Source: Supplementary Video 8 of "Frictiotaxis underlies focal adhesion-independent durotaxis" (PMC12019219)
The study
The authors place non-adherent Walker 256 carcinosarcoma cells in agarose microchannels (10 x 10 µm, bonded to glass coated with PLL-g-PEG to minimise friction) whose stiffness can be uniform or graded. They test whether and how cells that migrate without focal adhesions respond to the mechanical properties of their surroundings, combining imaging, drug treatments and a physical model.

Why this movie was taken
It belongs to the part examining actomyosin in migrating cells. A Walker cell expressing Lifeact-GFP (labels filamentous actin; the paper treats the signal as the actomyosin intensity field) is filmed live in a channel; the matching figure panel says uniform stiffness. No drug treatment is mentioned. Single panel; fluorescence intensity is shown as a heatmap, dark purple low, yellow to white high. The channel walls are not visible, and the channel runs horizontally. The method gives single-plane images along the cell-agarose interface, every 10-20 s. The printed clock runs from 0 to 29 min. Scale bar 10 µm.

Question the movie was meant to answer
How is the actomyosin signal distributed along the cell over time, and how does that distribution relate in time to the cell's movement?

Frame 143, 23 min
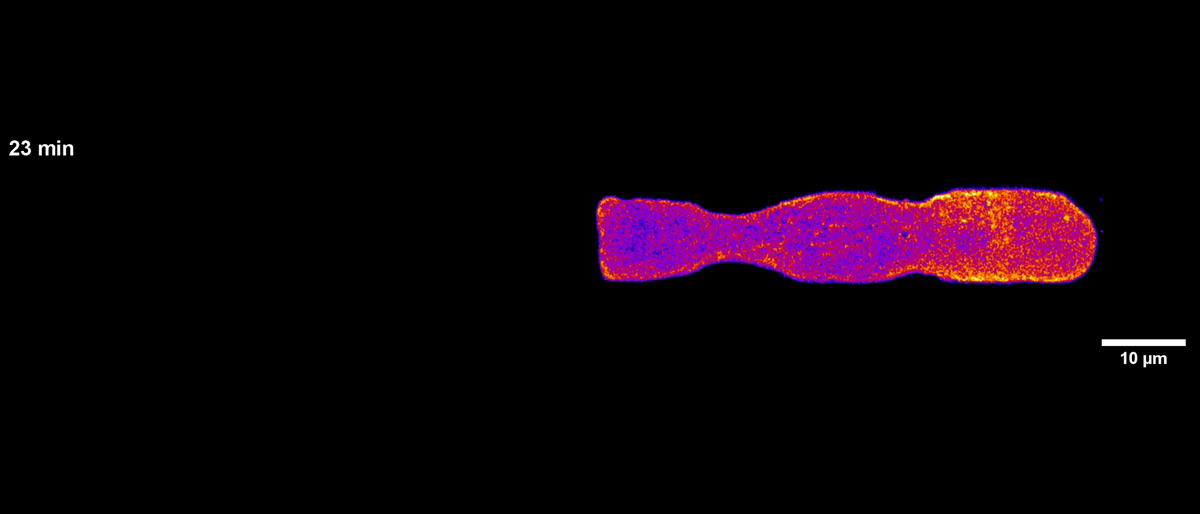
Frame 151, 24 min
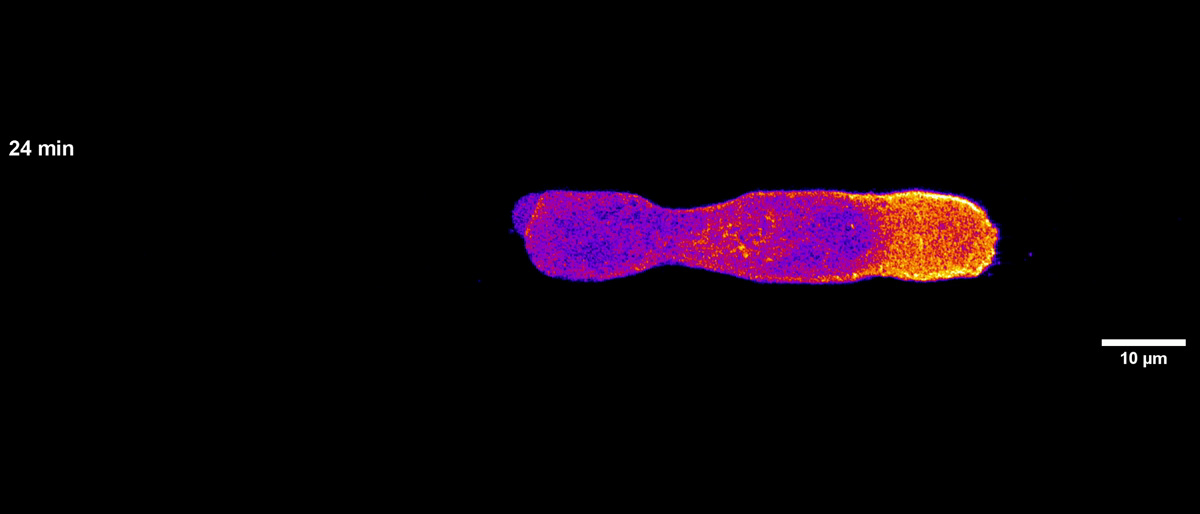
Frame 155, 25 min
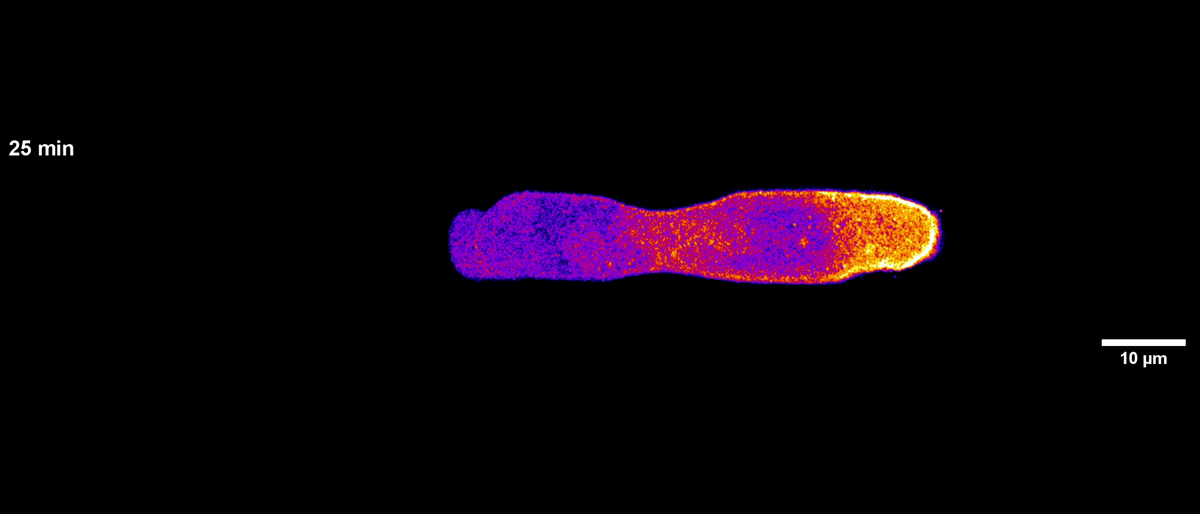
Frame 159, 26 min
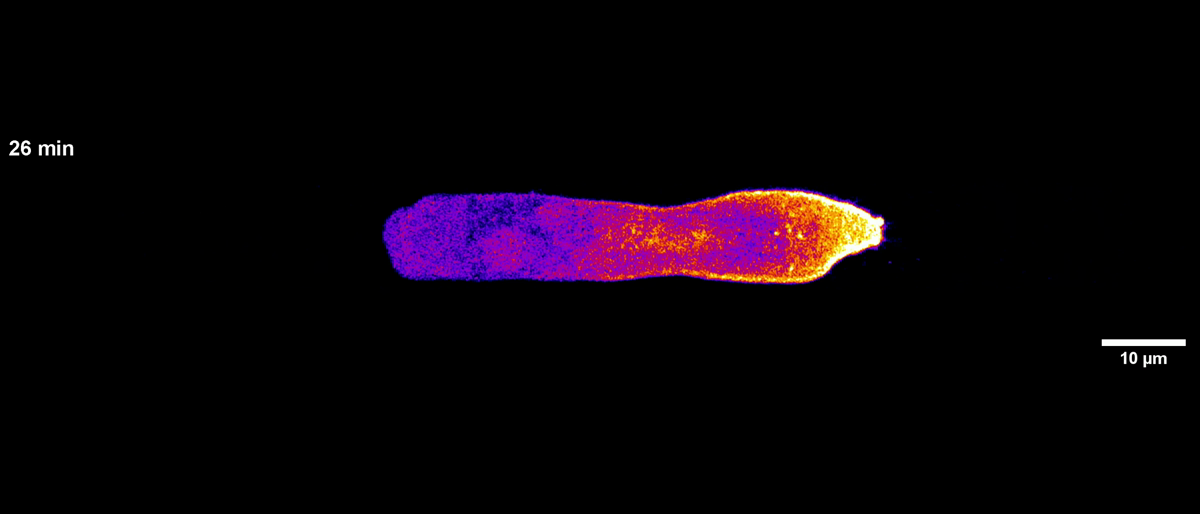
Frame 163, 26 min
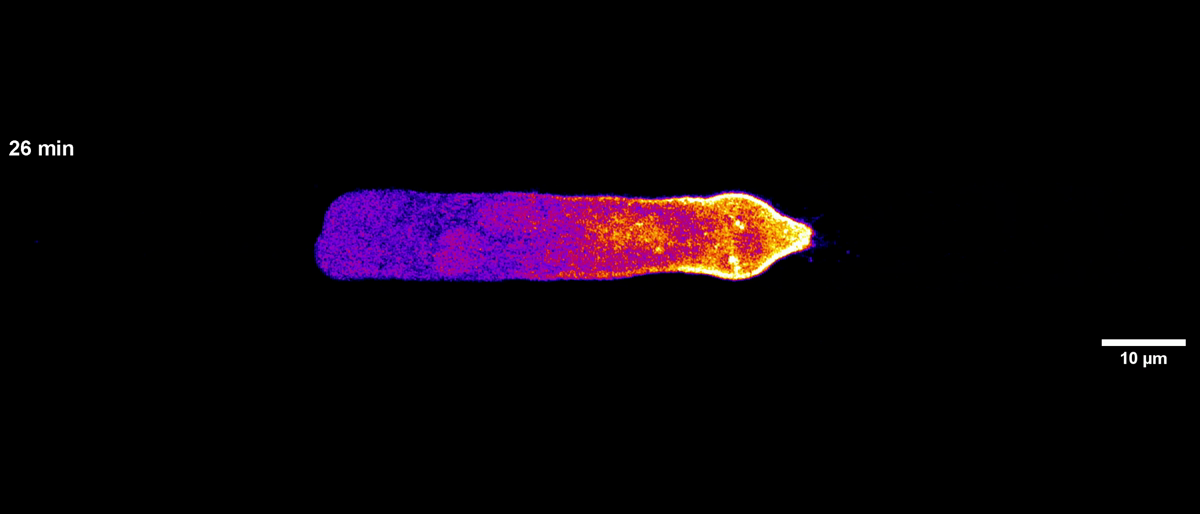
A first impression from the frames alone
The old rear cortex may become the neck, and later the rear waist, of the reversed cell. Seen: in frame 128 an F-actin-poor bleb sits between bright lobes at the rear pole. By frame 133 a large bulb lies beyond a narrow neck close to where that rear edge had been. The neck then moves with the cell for a time, stays nearly fixed in the channel, widens as the cell passes through, and tightens again near the tail. Inference: the founding bleb may herniate through a gap in the actin-rich rear cap, whose rim becomes the ring. The structure that closed the first run would then be reused at the back of the second, giving inherited cortical memory and not de novo polarity.

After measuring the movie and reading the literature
Reversing cell leaves through its old rear
One confined cancer cell turned round by bulging out through its old back end, and the narrow neck behind the bulge stayed nearly still while the body passed through it; whether the narrowing later seen at the new tail is made of the same cell surface is untested.

The decisive test, following the cortex itself, could not be made: interior texture tracking failed before about frame 165, and no photoconversion exists. What follows is about one cell and one reversal.

A Walker cell crawling right slows, bulges out through its former rear and leaves leftward. The first reader proposed that the actin-rich rim of the old rear became the neck behind the bulge and then the waist of the new tail.

The shape events are real. The movie holds 90 distinct images, each doubled. In frame 127 a dim bleb sits between bright lobes; 20 s later a bulb protrudes, and by frame 131 a neck 43 pixels wide lies about 5 µm inside the previous rear edge, near furrows seen intermittently at the base of the rear lobes. An origin in that region is plausible.

A retained bright rim is not seen. Bright pixels in the neck zone fall from 236 to 7 over frames 127-133, and from 131 to 143 neck edge signal is at or below the cell average, though in 129 it was slightly above. The same cortex could have been diluted or disassembled.

The neck first moves left with the cell. From frame 153 to 165 it stays at x 655-672 while the centroid moves 211 pixels, widening to 78 pixels without vanishing. It then tightens and travels about 13 µm from the tail.

Is the tail waist the same cortex? Evidence is divided. The waist moves into the bright rear zone: the zone's front edge stays 172-181 pixels from the tail in frames 161-165 while the width minimum goes from 193 to 110. But that edge jumped from 106 to 174 pixels between 157 and 159, so it is a poor material mark. Neck signal also rises smoothly from 59 to 115, and no separate second minimum appears, as expected of one neck recruiting actin. Against a need for inheritance, the single Video 9 control cell has a narrow tail without reversing, as had this cell in its first run.

The bulb and neck appear in 1 of 2 reversals: the Video 6 Myosin-GFP cell turned without them.

The paper plots this cell in Fig. 5h-k but the passages read do not discuss the neck, and its authors call reversal not understood. Supplementary Fig. 7 remained unopened. Bleb-led polarisation and bleb necks are known. What remains is a descriptive case; inherited cortical memory is untested and, I judge, unlikely.

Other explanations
(1) First reader's full chain: old rear rim becomes the ring, then the tail waist as inherited cortex. For: closeness to the old rear edge, earlier furrows, bleb between bright lobes, unbroken width minimum. Against: bright pixels lost from the neck zone, no enrichment after 129, 0 of 1 other reversal. About 15%. Its first step alone, neck from cortex at the base of the old rear lobes, about 60%.
(2) One constriction persists as a shape, with cortex passing through or being recruited to it. For: near-zero neck speed while the cell moves about 30-40 px per image, smooth rise in neck signal. Against: it then locks to the tail and tightens. About 30% for the tail stage.
(3) Tail waist descends from the first-run mid waist (x about 910). Against: that minimum fades after 153, twelve frames before the tail waist tightens at a similar distance from the tail. About 5%.
(4) Narrow place in the channel at x about 665. For: stationary 153-165. Against: neck lay at 733-747 before and moved with the cell after. Under 5%.
(5) Display artefact. Clipping and thresholding affect the bright tail and the boundary; a two-fold change in outline width is not explained so. About 3% for the neck.

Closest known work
Nearest: PMC4328143 (Ruprecht 2015, passages opened): contractility fluctuations and cortical flow prevent bleb retraction and polarise the cell, with a belt-like constriction by the cortex. Same: a bleb becomes the front of a constricted cell. Differs: zebrafish progenitors, no reversal through an old rear in the passages read. PMC8253594 (passages opened): leader-bleb neck with myosin and cortical disassembly. Same: neck where cortex turns over. Differs: steady blebs under flat confinement. PMC7588466 (passages opened): actin at the base of forming blebs, adhesive germ cells. PMC11068741 (passages opened): channel-confined monocytes with contractile rear. PMC12148041 (abstract only): actomyosin waves deform swimming cells towards the rear. PMC12019219 (source, passages opened). Left as new: in one cell, the descriptive path of a neck from a bleb at the old rear, through a stationary phase, to the tail.

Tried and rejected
Texture correlation with outlines included followed the neck closely over 133-153 (for example -20 v -23 px, -18 v -21), which would favour one material neck, but the silhouette drives it; at 163 it gave -39 px for the texture against +17 for the neck, which would favour replacement. Interior-only correlation recovered an imposed 20 px shift (0.74 v 0.25) but on real images before 165 was mostly 0.15-0.35, close to the second peak, so neither result is used. Later steps (171-177) show texture and waist moving alike. Vesicles were not tracked reliably. Two coexisting minima were sought at 161-167 and not found. Top and bottom minima differ by up to 23 px at 163, so the waist position then is uncertain. The edge boundary was kept only as weak evidence because of its jump at 157-159. First script failed on syntax.

